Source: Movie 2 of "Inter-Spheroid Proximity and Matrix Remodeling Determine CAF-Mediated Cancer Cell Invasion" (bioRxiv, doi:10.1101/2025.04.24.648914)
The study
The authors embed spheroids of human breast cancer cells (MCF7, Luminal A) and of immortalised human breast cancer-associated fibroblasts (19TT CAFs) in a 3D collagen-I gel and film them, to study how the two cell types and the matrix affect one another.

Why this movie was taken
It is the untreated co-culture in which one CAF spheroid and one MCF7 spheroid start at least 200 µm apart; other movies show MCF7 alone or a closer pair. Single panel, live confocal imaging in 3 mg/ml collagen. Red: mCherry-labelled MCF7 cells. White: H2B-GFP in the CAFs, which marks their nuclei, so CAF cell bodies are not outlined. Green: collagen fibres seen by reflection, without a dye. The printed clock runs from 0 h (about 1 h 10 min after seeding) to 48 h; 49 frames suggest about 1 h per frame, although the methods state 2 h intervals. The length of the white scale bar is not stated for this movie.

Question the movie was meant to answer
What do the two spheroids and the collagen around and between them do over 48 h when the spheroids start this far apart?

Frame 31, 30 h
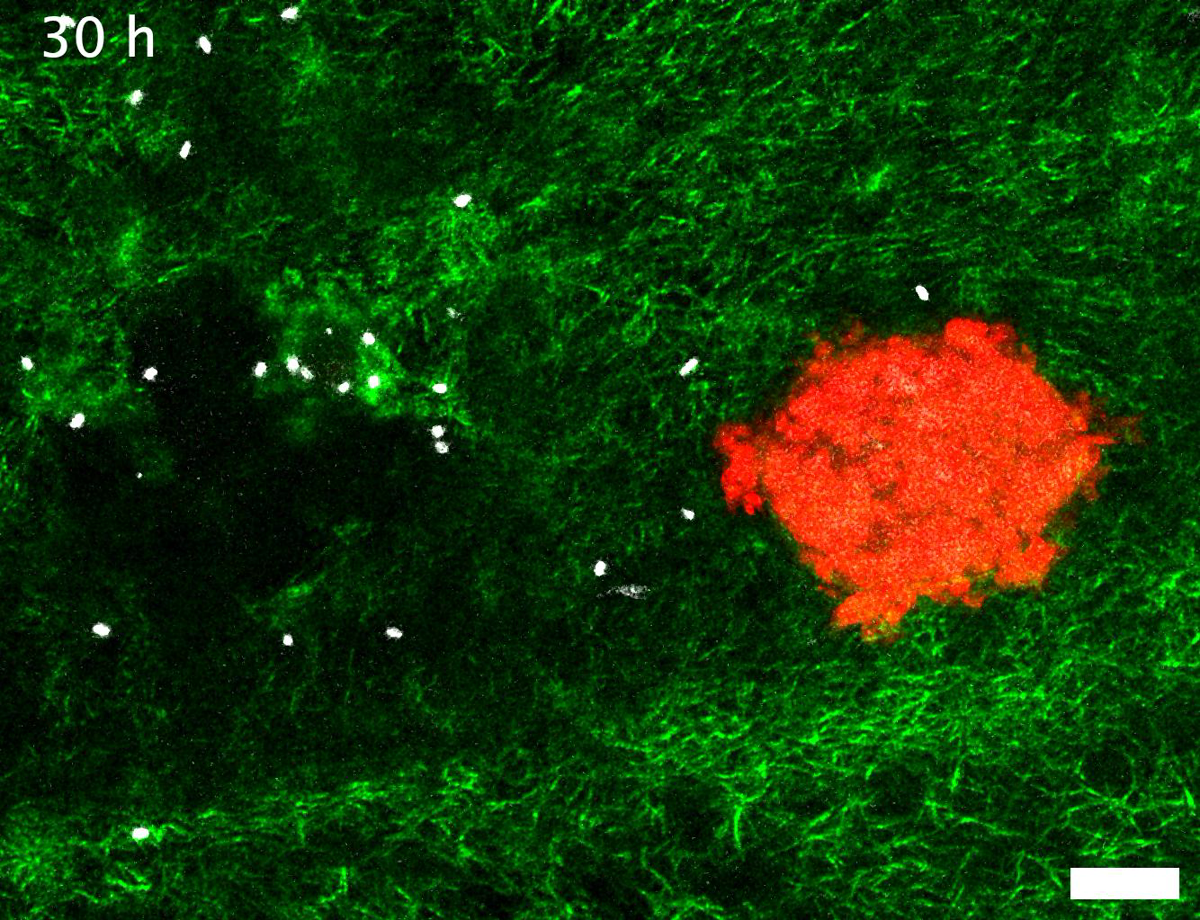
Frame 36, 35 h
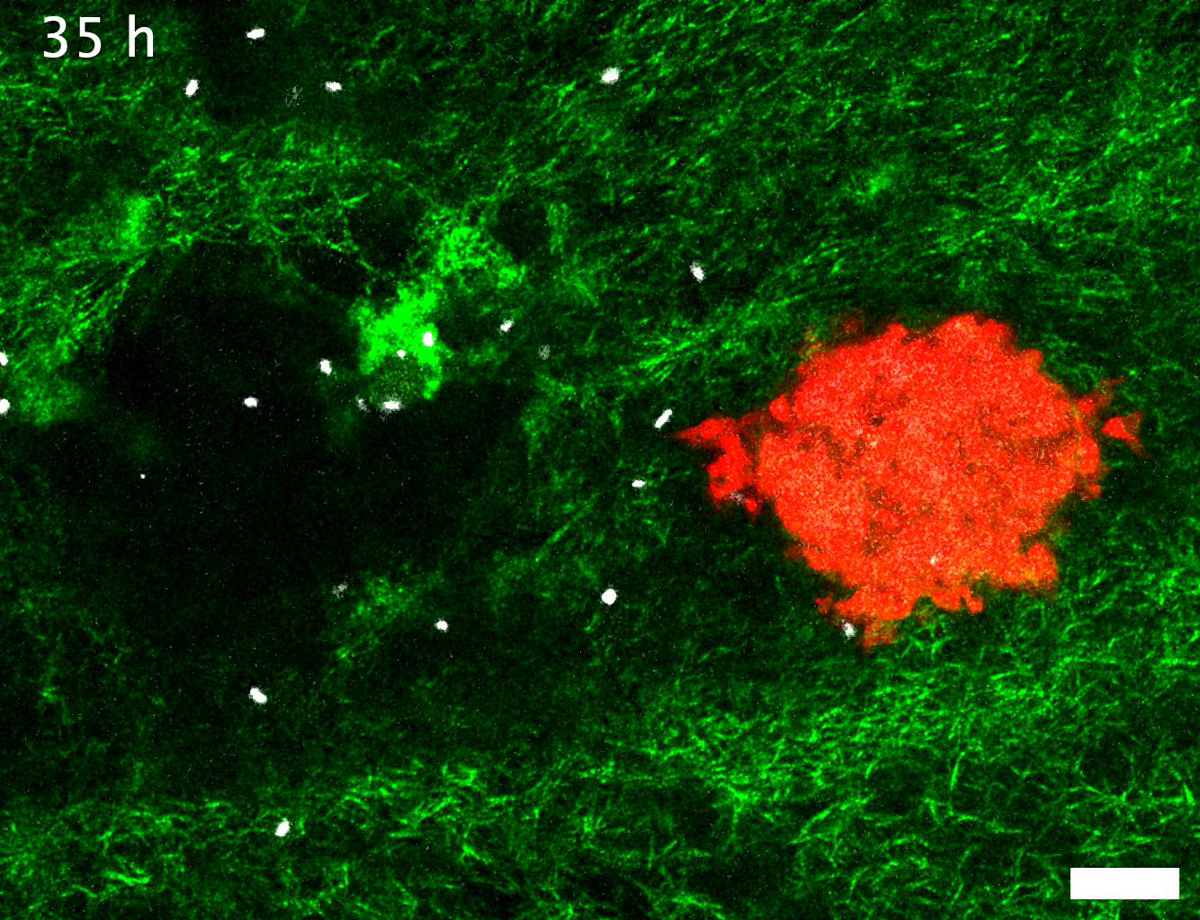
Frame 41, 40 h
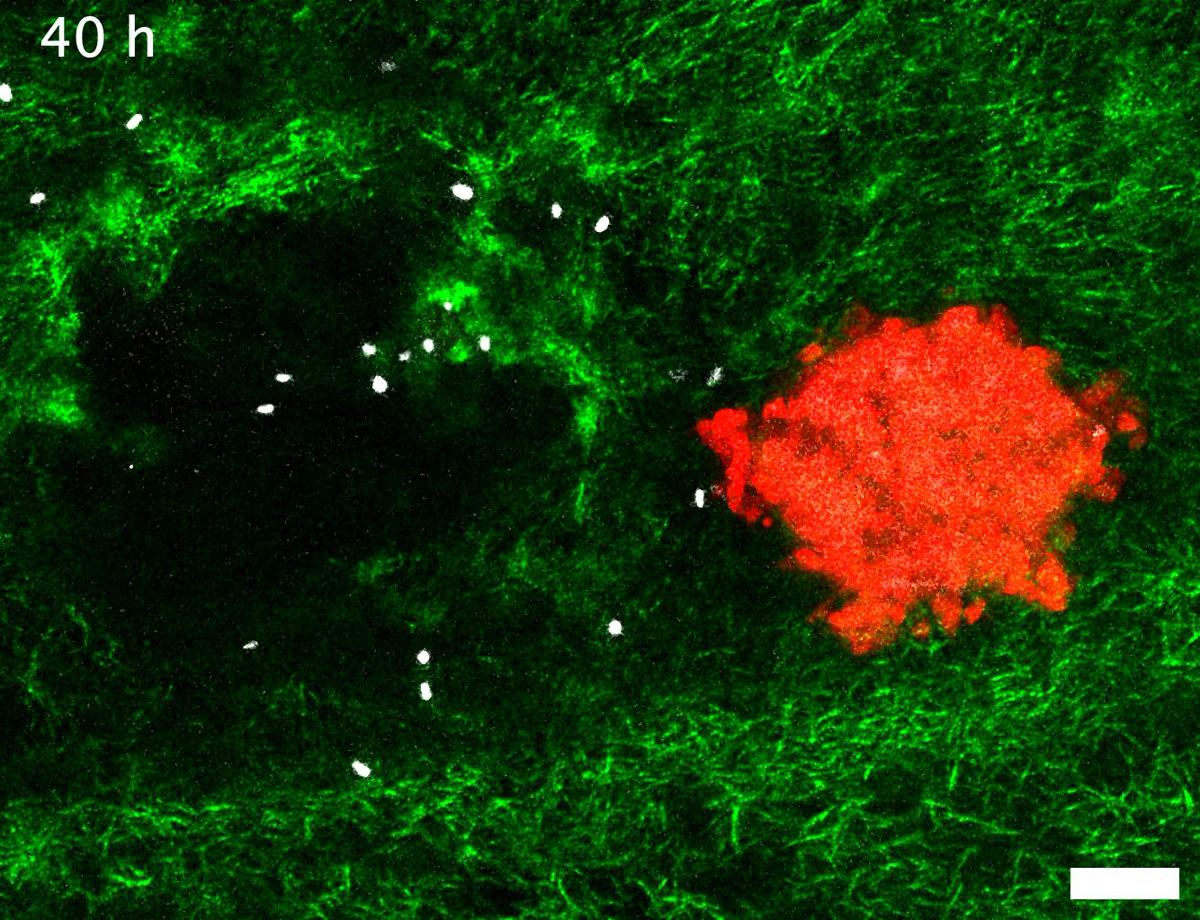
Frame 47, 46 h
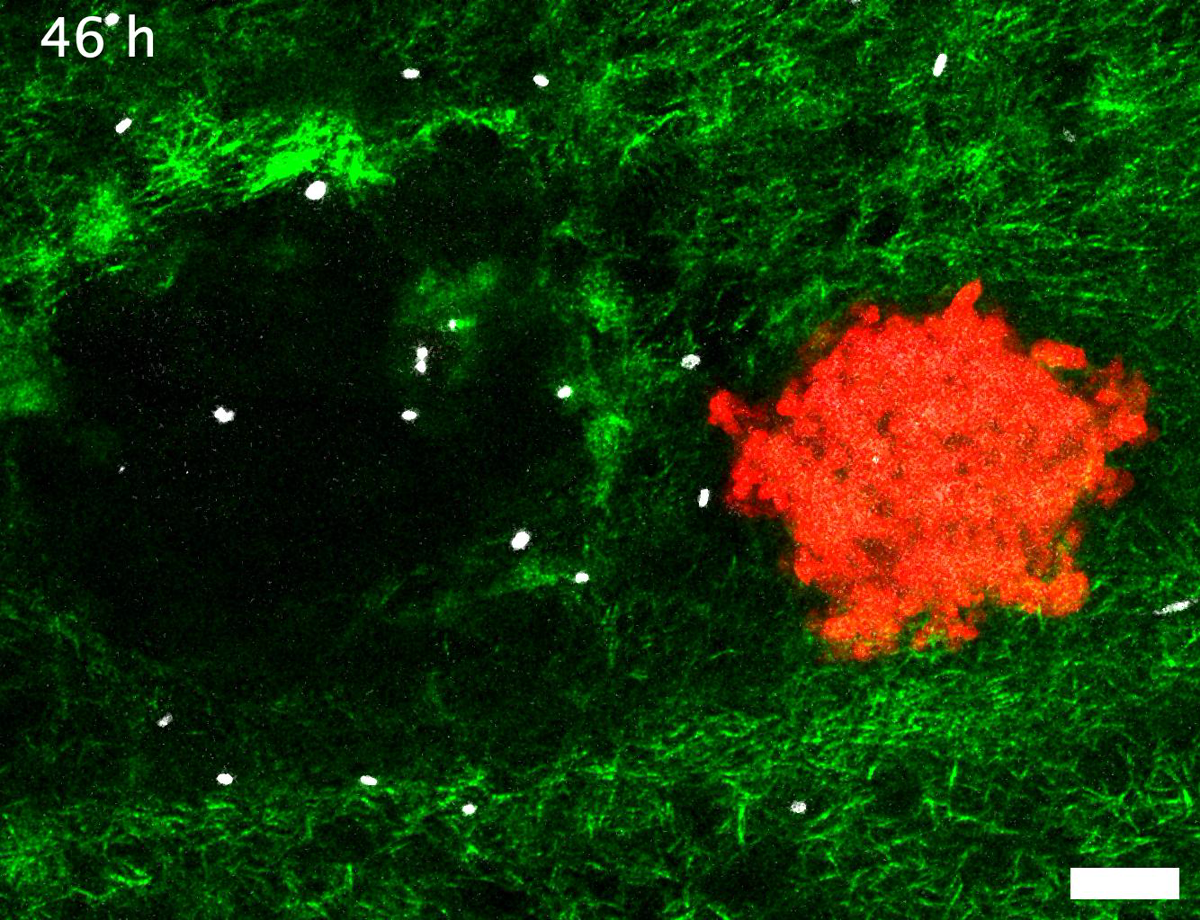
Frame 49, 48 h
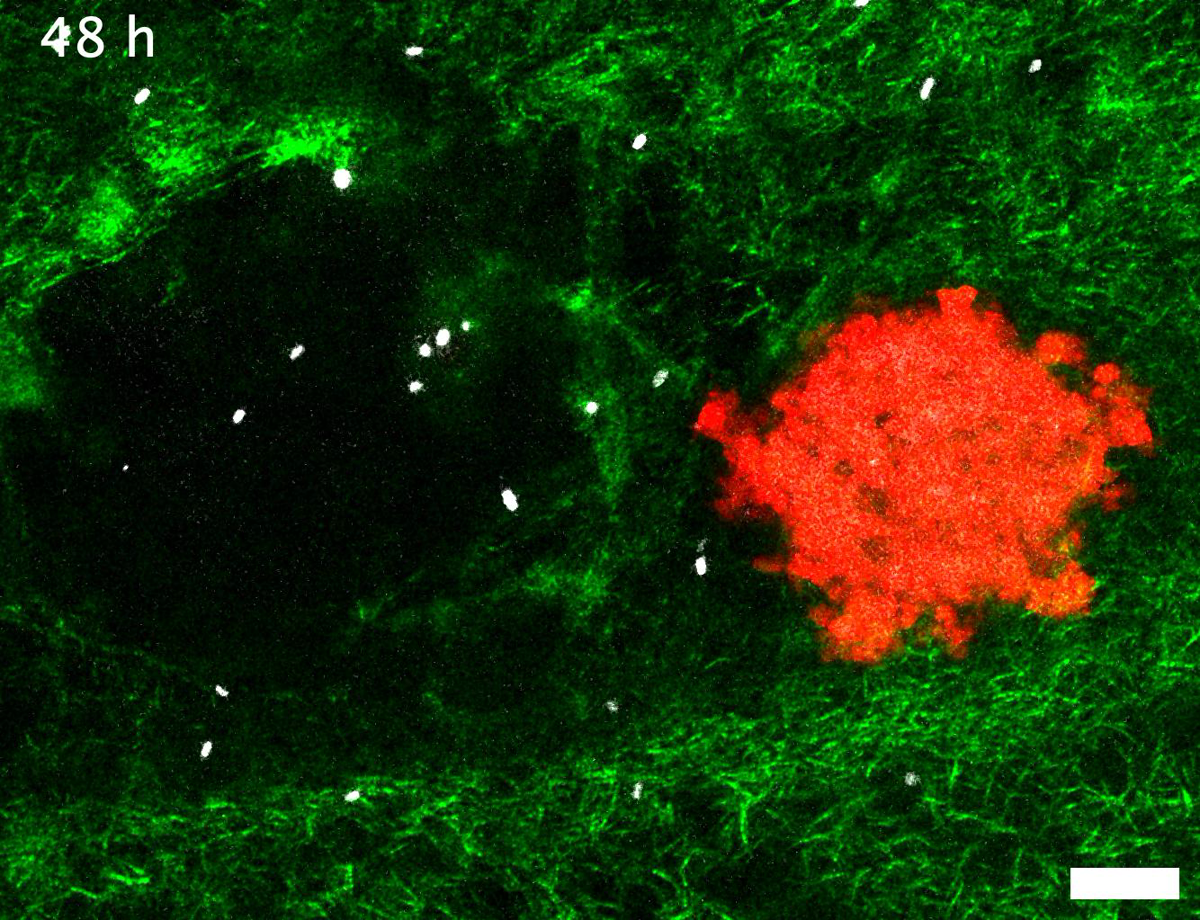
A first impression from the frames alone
The tumour-facing void edge seems to stall while the void keeps growing elsewhere, and a collagen strand builds along it across the pair axis. Seen: from about 32 h the edge facing the tumour advances only slightly, while the void extends up, down and away from the tumour. From 37 h a reflective strand lies along that edge, and at 48 h it is a long, nearly straight curtain between the two populations. Inference: the fibres here may be held under tension between CAF pulling and a resisting tumour-side matrix. In other work, strained collagen can resist collagenase, so tension might protect the curtain. It would then be a barrier or load-bearing wall rather than a bridge.

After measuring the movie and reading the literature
Collagen strand edges the hole fibroblasts digest
As fibroblasts clear a hole in a collagen gel, a bright collagen strand comes to line the side facing the tumour, but the hole has not stopped only there, and a longer, straighter strand forms beside a hole in one gel that holds no tumour.

Tests that would settle the cause (cutting the strand, three-dimensional stacks, replicate pairs) cannot be run on these files. What follows rests on one strand in this movie and one in a control.

Fibroblasts in a collagen gel haul fibres together and also digest them. Here a dark hole opens where the CAF spheroid was, and from about 37 h a bright strand runs along its tumour-facing side. Does the hole stall there because the tumour side resists, making a load-bearing wall?

The strand is real. Its ridge roughly doubles in brightness to a peak at frames 38-39, then falls unevenly by about a third while shifting about 27 pixels toward the tumour. It is branched and knotty rather than a clean curtain. Image drift is too small to create it.

The stall is weaker than described. The tumour-facing edge slows from about 6 to 2 pixels per hour, but only after about 37 h, and it keeps moving. The lower and lower-left edges are then slower still; the upper and lower-right edges are faster. The fastest, at upper right, partly reflects clearing of the CAF cluster's remains. With a looser threshold the tumour-facing sector is second fastest. The left edge meets the picture border.

The tumour-specific reading fares badly in the controls. Of two tumour-free movies that form voids, one (Movie 7) builds a longer, straighter strand within 24 h, printed in Fig 4A; the other, Movie 4, does not. Of three void-forming movies with a tumour, only this one has it. So a tumour is not needed; whether it influences position is untested. In Movie 7 the hole opens away from the strand, which does fit a strand-lined edge advancing less, for whatever reason.

The simplest account is bundled collagen left at a digestion edge. The authors show CAFs drawing fibres in from other planes, and batimastat stopping holes but not bundling. Applying this to the strand is our inference. Tension protection is possible, since strained collagen resists MMP-8 between pipettes, but no force was measured. Nor is it shown to be a barrier: CAF nuclei were on the tumour side before it was clear, and dark patches appear beyond it, though no cell was followed through it.

The preprint pictures the strand in Fig 2D without naming it and plots only total void fraction. No published description was found in a limited search. Measuring void edges by direction across the existing replicates, in three dimensions, would be the useful next step. It is an ordinary outcome of traction followed by digestion, of low interest.

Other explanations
1. Tumour-side matrix resists pulling and holds the strand taut (first reader). For: it lies across the pair axis; edge there slows after frame 38. Against: 1 of 2 tumour-free void-forming movies has a strand, 2 of 3 tumour-containing ones lack it; tumour-facing edge is not the slowest. Force untested. About 0.1. 
2. Tension protection with no tumour role: a taut bundle digested late. For: straight strand and void opening away from it in Movie 7; strained collagen outlasts slack collagen in MMP-8. Against: no tension measured; brightness falls unevenly after frame 39. Can coexist with the best explanation; about 0.25 as a contributor. 
3. Optical: a bundle entering the single reflection plane or turning flat brightens without more collagen. For: Fig S3 shows exchange between 20 µm planes. Against: followed for about 12 h alongside the void edge. About 0.1 alone; may well affect brightness. 
4. Barrier to cells or digestion. Against: CAF nuclei were on the tumour side by frames 33-34; dark patches appear beyond the upper strand by frames 47-49. No nucleus was tracked through the strand, so a barrier is not disproved. About 0.05. 
5. Pre-existing gel structure, such as the dense lower collagen band, sets edge speeds. Plausible, untested; it also weakens any comparison with the downward edge.

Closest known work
Nearest opened: the source preprint 10.1101/2025.04.24.648914: same cells and gel; reports CAF bundling, voids and MMP dependence. Left as new: naming a strand at the void edge and measuring edge speed by direction, in one movie. 
PMC2925882 (opened at passages): strained reconstituted collagen persists longer in MMP-8 (9822 against 7805 s, directional edge intensity); no cells, imposed strain. 
PMC10618488 (abstract only): contractile CAF capsule compresses cancer cells; a cell capsule round the tumour, not collagen left at a digestion edge. 
PMC6478854 (abstract only): fibroblast contraction deforms, condenses and aligns collagen; no digestion edge in the abstract. 
No closer paper found in 7 searches of open titles and abstracts.

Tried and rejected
Ridge tracking is unreliable before frame 37 and jumps at frame 36 (x=650). Patch tracking in the middle gap and strand lost 8 and 4 of 17 steps and was not used. The upper gap (no lost steps) moved about 14 px left over frames 19-32 and 14 px right over 32-49, which could mean relaxation, but the far-right window moved 16 px left, so it is not pressed. Tumour left-edge detection failed in several frames and was discarded. In Movie 7 whole-window coherency was low (0.17-0.32), so its straightness rests on the images and a steady ridge (325-330 px, frames 8-13), not on that number. Two scripts failed and were rerun. The file labelled Movie 8 (batimastat) has a large void, at odds with the text on batimastat, and the text pairs Movies 8 and 9 differently from the captions, so it was counted as a void-forming pair but not as a drug control.

